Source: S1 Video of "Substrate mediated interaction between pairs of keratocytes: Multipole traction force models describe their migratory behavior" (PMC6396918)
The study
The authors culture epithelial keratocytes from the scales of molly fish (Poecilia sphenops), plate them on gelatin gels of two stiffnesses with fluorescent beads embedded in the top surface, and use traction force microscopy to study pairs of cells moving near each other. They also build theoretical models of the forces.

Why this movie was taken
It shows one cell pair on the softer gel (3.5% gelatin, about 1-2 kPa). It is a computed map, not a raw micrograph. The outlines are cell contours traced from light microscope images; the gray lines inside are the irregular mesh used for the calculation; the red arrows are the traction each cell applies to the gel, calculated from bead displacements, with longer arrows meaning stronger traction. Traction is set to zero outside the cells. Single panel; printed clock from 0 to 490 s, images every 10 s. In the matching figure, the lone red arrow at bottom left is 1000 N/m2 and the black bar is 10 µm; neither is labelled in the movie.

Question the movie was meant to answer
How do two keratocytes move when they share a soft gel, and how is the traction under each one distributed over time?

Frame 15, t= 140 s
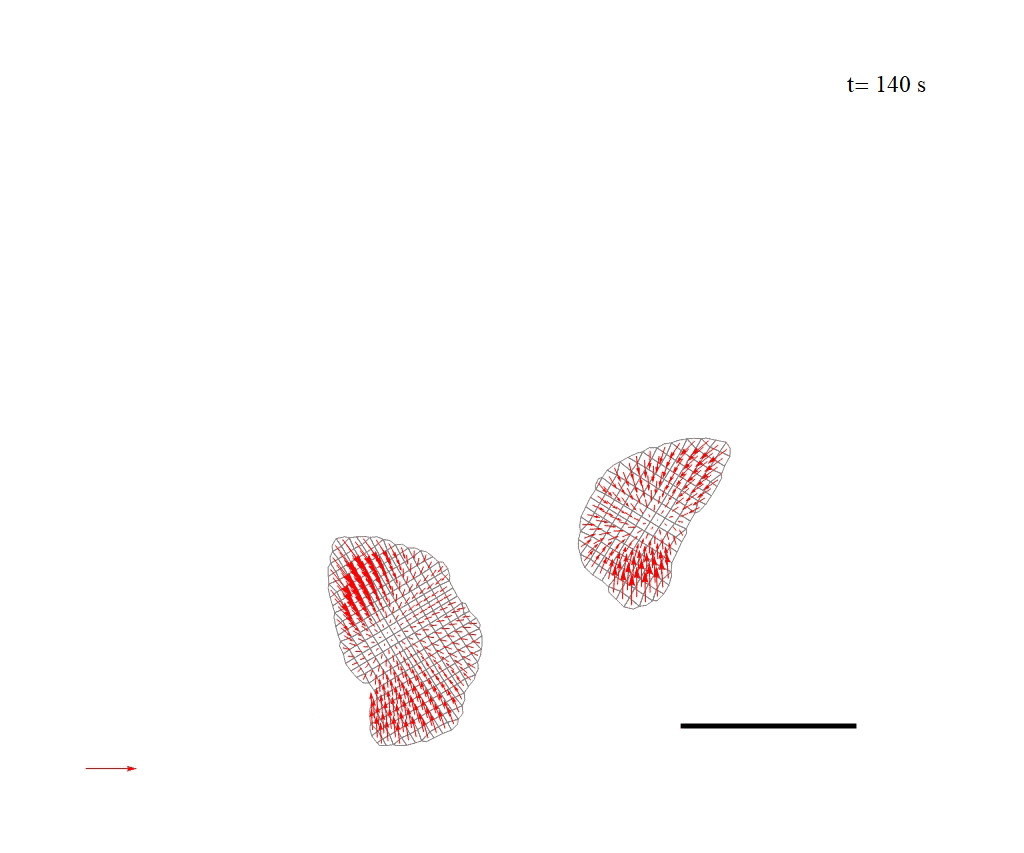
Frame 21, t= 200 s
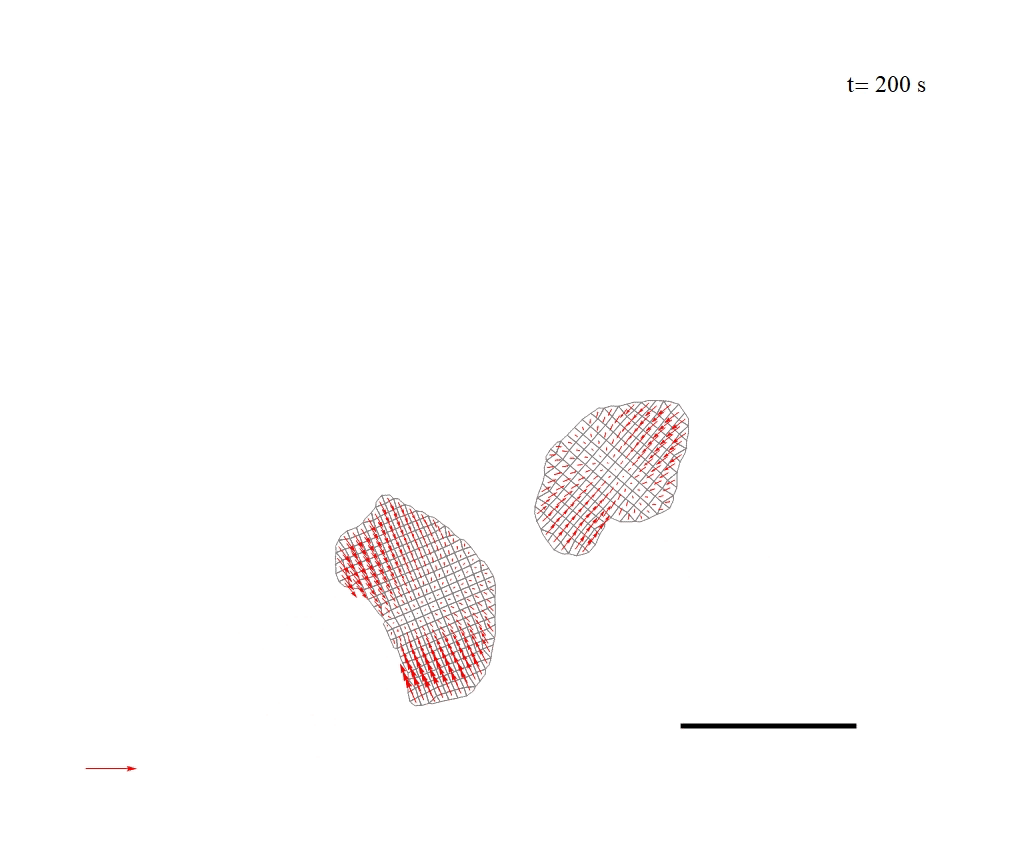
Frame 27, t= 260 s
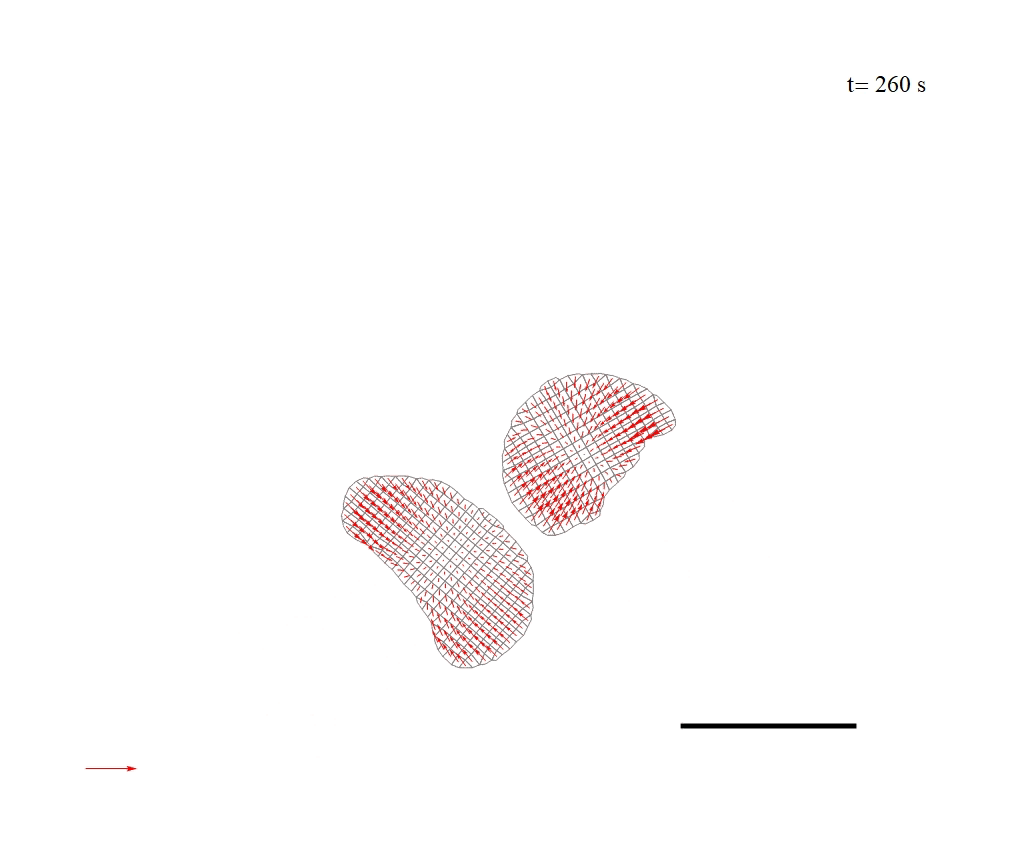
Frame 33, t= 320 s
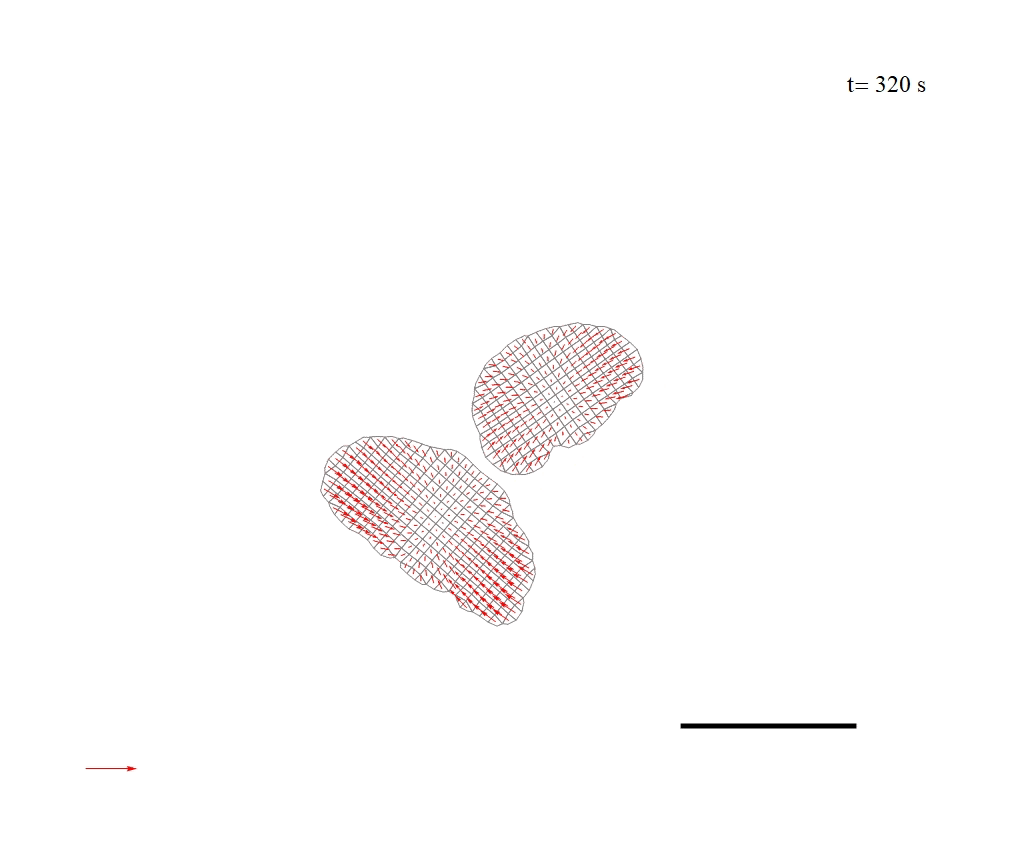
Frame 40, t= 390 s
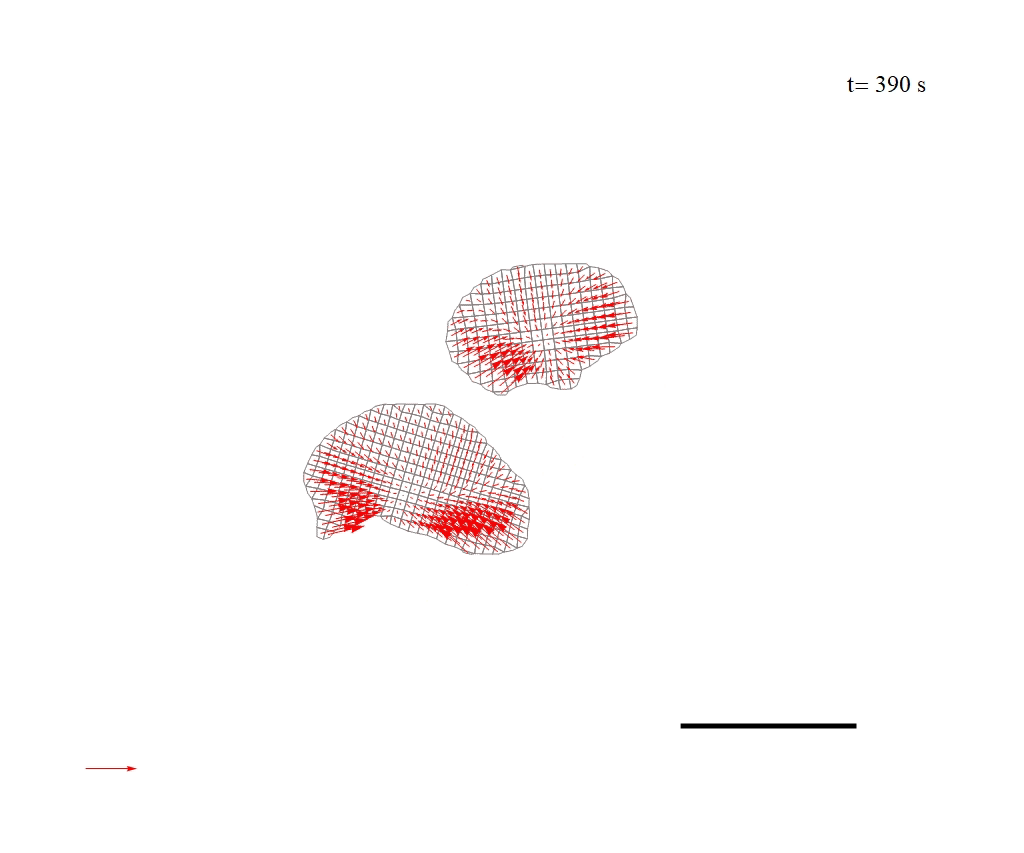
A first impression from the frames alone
The most concentrated pull often lies in the outer wing of each turn, in both cells, and in the left cell appears before its main turn. Seen: the left cell's strongest traction is mostly in its upper wing until about 160 s, then its lower wing becomes dominant at 190, 210, 250 and 280 s. That lower wing is the one that swings forward in the main turn (from about 240 s) and again at 430-440 s. The right cell turns in the opposite sense, so its outer wing is the neighbour-side one, and that wing carries the sharpest hot spot at 120-150, 370-400 and 440-450 s. Exceptions are visible: the right cell's far wing pulls as hard or harder at 180-200 and around 300 s. Established: contractile and adhesive asymmetry at the rear can steer keratocytes. Inference: traction may concentrate on the outer side before that side slips forward, which would predict turning for each cell without any signal from its neighbour. Because a crawling cell's forces should nearly balance, a hot spot may mean the same force on a smaller adhesive area, not a larger force.

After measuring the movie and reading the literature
Outer-wing pull is weak; no shown lead
In two fish skin cells turning away from each other, the sharpest pull on the gel lies under the outer side of the turn in only slightly more than half of the images (60 of 100), and the left cell's path starts to bend while its inner side is the sharper one, so the pattern is not shown to come before or cause the turn.

A keratocyte pulls the gel inward from two rear-side wings. The first reader saw the sharper pull often under the outer wing of a turn and suggested it comes first and may cause the turn.

Against that: the decisive tests (turning lone cells, myosin and adhesion labels, raw bead images) cannot be run here, and the timing test that can be run does not support it. The left cell's path went from 16 to 37 degrees between 60-120 s and 120-180 s, while its inner wing was on average the sharper. Against its body rotation, the asymmetry follows (r 0.44) more than it leads (r 0.14); the right cell shows neither.

The named images are mostly read correctly. In the left cell the inner wing is sharper in 5/5 images at 120-160 s, the outer wing at 190, 210, 250 and 280 s and in 10/10 at 400-490 s. In the right cell the outer wing is sharper in 11/12 early images, 5/5 at 120-160 s and 8/10 late ones, with the stated exception. Over the film the rule is weak: 29/50 and 31/50 images.

In the two other pairs, 4/4 cells also lean outward. But the one lone, non-turning cell leans to one side as much (0.057), so the lean is not specific to turning here. Across six turning cells, two show a lead and two show a trail. The pooled lead is r 0.11, p 0.07 and does not differ from the trail (p 0.18). The test would miss about half of weak leads, so a small one is not excluded.

What a hot spot means: net force per cell is set to zero, wing sums barely differ, and the peak difference tracks how compact each focus is (r 0.92-0.96). The first reader's caution was right. The height of the peaks also flickers in both cells together, in 3/3 pairs (r 0.81, 0.82, 0.64, far above time-shifted values), and the 280 s spike is in both curves of Fig 3. That flicker does not explain which wing is sharper, because side changes are uncorrelated between cells. Its cause is untested; contour jitter and area do not account for it. A reconstruction effect is an inference.

The paper already reports broken left-right traction symmetry during turning and direction changing before the traction dipoles. An outer contractile side is expected from stress-fibre cutting.

Verdict: real in the named images, weak overall, not specific to turning in one control, and no lead shown.

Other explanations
A. Outer-wing concentration precedes and helps drive the turn (first reader). About 13%. For: same sign in 6/6 turning cells; lower wing sharper at 190-280 s before most axis rotation of the left cell (8 deg at 100-190 s, then 23, 26, 32 per 100 s); leads in 2/6 cells (0.37, 0.26); pooled p 0.066. Against: left path bends with inner wing sharper; trailing in 2/6 cells, including the left cell; 4/6 cells no lead; one lead cell turns only 22 deg; the straight lone cell leans equally. Needed and not possible here: turning lone cells, myosin and adhesion labels.

B. The neighbour's strain field polarises traction. About 7%. For: in the right cell the outer wing is the neighbour-side one. Against: its bias was already there at 0-110 s, when the paper's Fig 1A shows separate displacement fields at 0 s; the left cell's favoured wing switches.

C. Mainly a plotting, segmentation or reconstruction artefact, including the side bias. About 10%. For: overlapping arrows; published tests show reconstruction inflates peaks and noise adds them. Against: robust to smoothing and cropping; side bias not shared between cells; the 280 s total-force spike is in both curves of Fig 3.

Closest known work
Nearest: PMC6396918 (source, opened). Same cells; reports broken left-right traction symmetry during turning and direction changing before the dipoles. Left as new: only a per-wing count and a lag test with a mostly negative result.

PMC6050267 (opened, passages): keratocytes with stress fibres cut on one side turn toward the cut side, so the intact contractile side is outermost. Same: contractile side outside. Differs: perturbation, no traction maps.

PMC5705165 (opened, passages): model in which myosin gathering in a small rear region breaks symmetry and gives turning. Differs: theory.

PMC8666840 (opened, passages): cites keratocyte traction as two persistent, nearly symmetric rear foci. Differs: own data are Dictyostelium.

PMC3086868 (opened, passages): adhesion strength sets keratocyte shape; no wing traction v turning in those passages.

PMC5325618 (opened, passages): reconstruction inflates traction peaks; noise adds peaks.

Allen and colleagues on rear steering (recalled) was not found in three searches: a lead, not a test.

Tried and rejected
- Wing sum instead of peak: same direction, smaller effect.
- Other smoothing and cropped wings: no change.
- Removing 11 high-traction images: dP 0.047 and 0.070; outer sharper in 56% and 54% of the rest.
- Shared flicker as the cause of the side bias: rejected, between-cell dP changes r about 0.
- Stage or contour jitter as the cause of the flicker: not supported.
- Instantaneous heading rate: dominated by centroid jitter; displacement windows used.
- Pooled lead test: r 0.106, p 0.066, inconclusive.
- Repeated frames: none printed for the main movie. Arrows not individually digitised.

